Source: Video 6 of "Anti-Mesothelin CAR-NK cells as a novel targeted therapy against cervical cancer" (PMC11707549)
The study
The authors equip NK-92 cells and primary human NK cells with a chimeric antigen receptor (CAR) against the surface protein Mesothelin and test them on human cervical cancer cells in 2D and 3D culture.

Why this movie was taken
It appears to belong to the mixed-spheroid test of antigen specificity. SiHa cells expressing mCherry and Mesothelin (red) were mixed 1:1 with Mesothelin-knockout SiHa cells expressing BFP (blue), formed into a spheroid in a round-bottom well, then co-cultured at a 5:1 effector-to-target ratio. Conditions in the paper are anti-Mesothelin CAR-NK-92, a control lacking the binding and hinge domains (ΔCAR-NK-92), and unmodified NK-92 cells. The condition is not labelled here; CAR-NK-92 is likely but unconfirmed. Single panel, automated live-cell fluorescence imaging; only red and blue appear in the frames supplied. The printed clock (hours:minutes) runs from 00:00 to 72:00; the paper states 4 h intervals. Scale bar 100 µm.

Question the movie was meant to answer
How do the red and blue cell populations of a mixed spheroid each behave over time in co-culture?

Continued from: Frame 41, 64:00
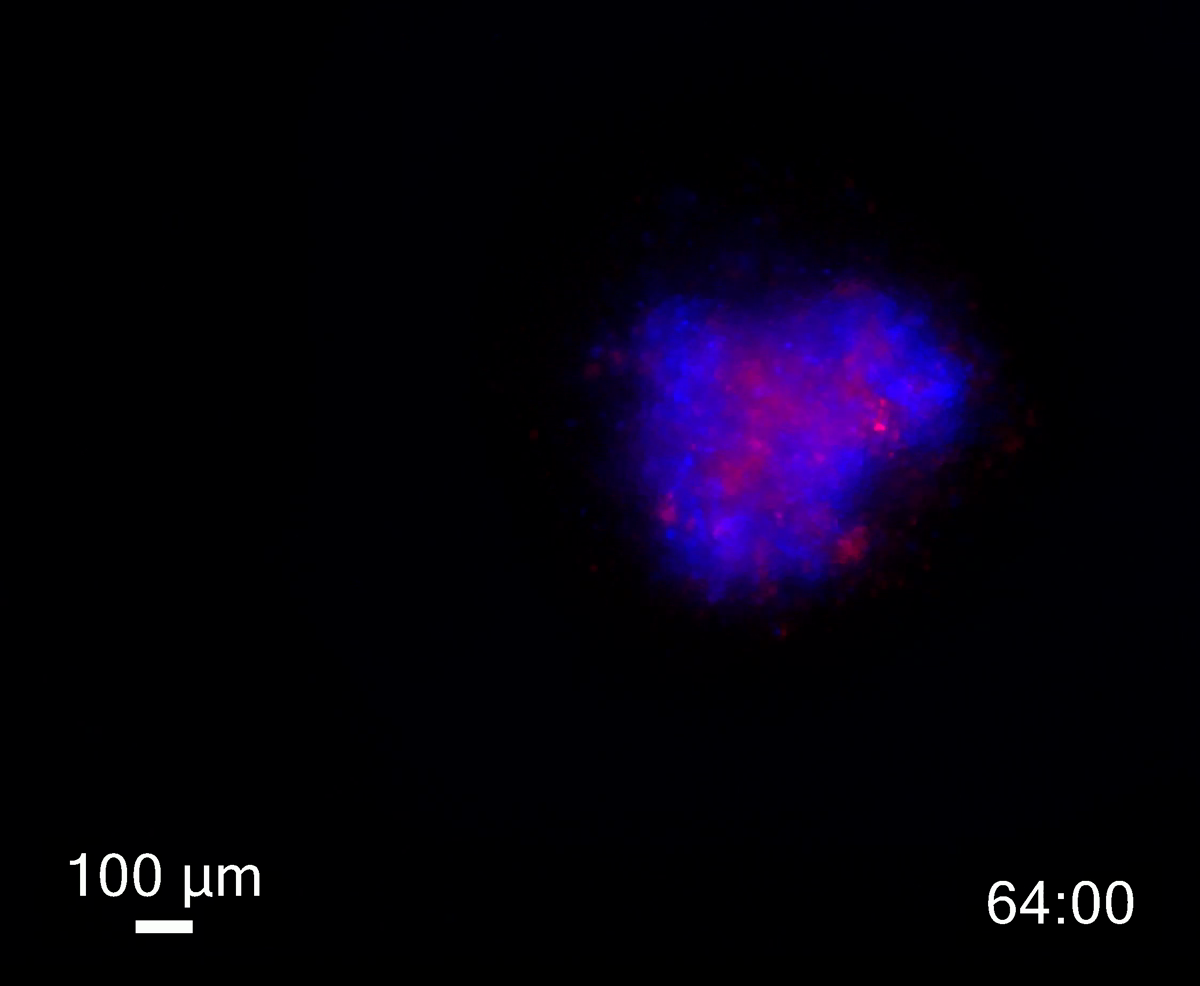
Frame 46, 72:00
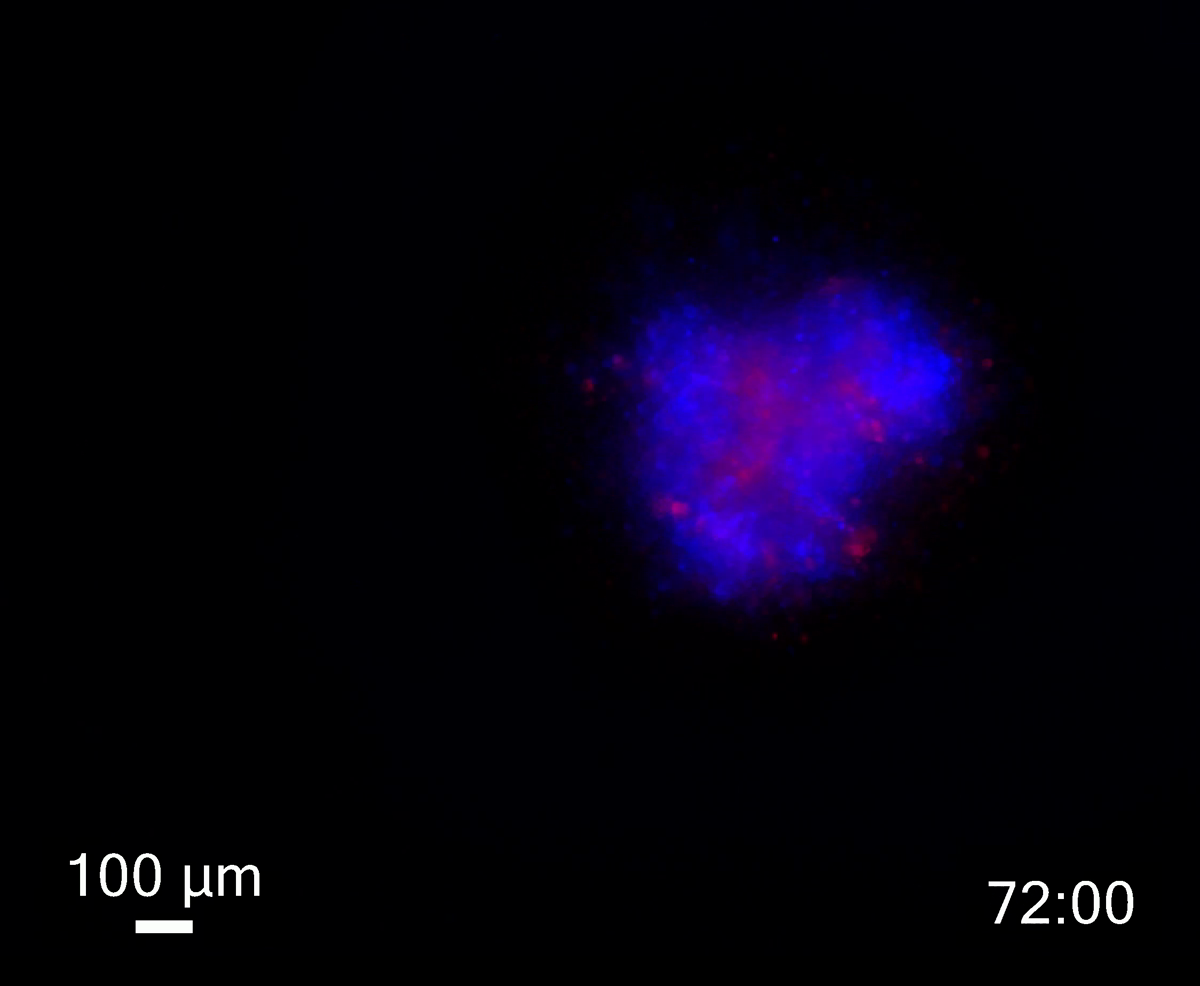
The spheroid ends the 72 hours as a mass dominated by Mesothelin-knockout cells, with Mesothelin-bearing cells depleted but not eliminated. Over the last 8 hours mCherry signal falls about another 14% while BFP still gains about 4%. The central mCherry region dims without clearly narrowing, so its cells appear to be lost, or buried under BFP cells, throughout the region rather than peeled from its edges. The brightest mCherry spots beside the right lobe fade by 68:00, leaving a dimmer cluster, as the right lobe becomes the brightest BFP area. That pattern fits slow, antigen-directed killing with knockout cells spared beside dying neighbours. Overgrowth alone is a poor explanation, because mCherry signal rises about 6% over these hours in the companion mixed spheroid (Video 5), where BFP also grows.

Some mCherry cells persist in compact groups at the lower lobe's tip and left edge, and the left-edge group even brightens, through clustering or coming into focus. Being near the surface therefore does not guarantee rapid loss. Small mCherry bodies still lie around the rim, probably shed cells or remains. The footprint changes by only about 2%, presumably because BFP cells preserve cohesion. Selectivity is supported, but proving CAR dependence needs this movie's condition and the labelled ΔCAR and unmodified NK-92 controls.

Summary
The mixed spheroid tests whether NK cells distinguish Mesothelin-bearing (mCherry) tumour cells from adjacent knockouts (BFP). A CAR that binds Mesothelin should trigger perforin and granzyme release; native receptors could still harm either population. The NK cells are unseen and the condition is unlabelled, so killing is inferred.

At 00:00 both populations fill a lobed aggregate about 600 µm across. By 04:00 cells or fragments of both kinds lie around it, and by 16:00 most have gathered against its upper and left sides. The companion mixed spheroid (Video 5, also unlabelled) develops a similar early halo, then gains in both populations, so the halo more likely reflects dislodgement and regrouping than selective killing. BFP signal then climbs throughout, while mCherry rises only slightly, levels off between about 32:00 and 40:00, and falls with increasing speed to 72:00. By the end mCherry cells are reduced to a dim centre and small peripheral groups within a mass dominated by BFP cells. The footprint grows by about 40% and its notches fill in, so surviving cells, largely knockouts, probably maintain and enlarge the aggregate.

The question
The two populations behave differently. Displayed BFP signal roughly doubles over 72 hours. The mCherry, Mesothelin-bearing signal gains about 13% between 04:00 and 40:00, then loses about a third and ends about 30% below its start; it is not eliminated. Frames at 00:00 and 16:00 show both abundant; 40:00 shows mCherry stalled, 52:00 the start of net loss, and 72:00 the clearest difference. Some BFP pieces are also shed, so loss is not exclusive.

This fits slow, antigen-directed killing. In the companion spheroid BFP also doubles, but mCherry rises about 1.8-fold, so bleaching, reporter instability or knockout overgrowth alone is unlikely to explain the fall. Screening of mCherry by overlying BFP cells, softening focus and a display scale that may not be linear still prevent cell counting. With neither movie labelled and one spheroid each, CAR dependence remains unproven.

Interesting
First, net mCherry loss comes late, after about 40 hours, although NK cells can kill within hours: NK92-MI killed 99% of adherent U-2 OS cells in 24 hours [PMC5216932]. The mCherry population lags behind its neighbours much earlier, however, so killing may begin early and be masked by growth. Slow penetration is another possibility; NK cells took much longer to destroy SiHa and CaSki cervical carcinoma spheroids than monolayers [PMC4422268]. Lingering mCherry in dying cells could add to the delay. I am confident of the timing, but not its cause. Labelled NK cells, a caspase reporter and confocal imaging would separate these.

Second, compact mCherry groups remain at the lower lobe's tip and left edge at 72:00, where effectors should have access. They could be antigen-low survivors, sheltered cells or dead remains. Confidence is moderate that they persist, low that they are viable. Sorting them for viability, Mesothelin staining and rechallenge would test this.

Third, the BFP knockouts expand about as much here as in the companion, although their mCherry neighbours decline. That suggests little net bystander harm and little growth benefit from vacated space. Confidence is low to moderate, since this compares one spheroid with one. Tracking nuclei with a proliferation marker, with and without NK cells, would test it.

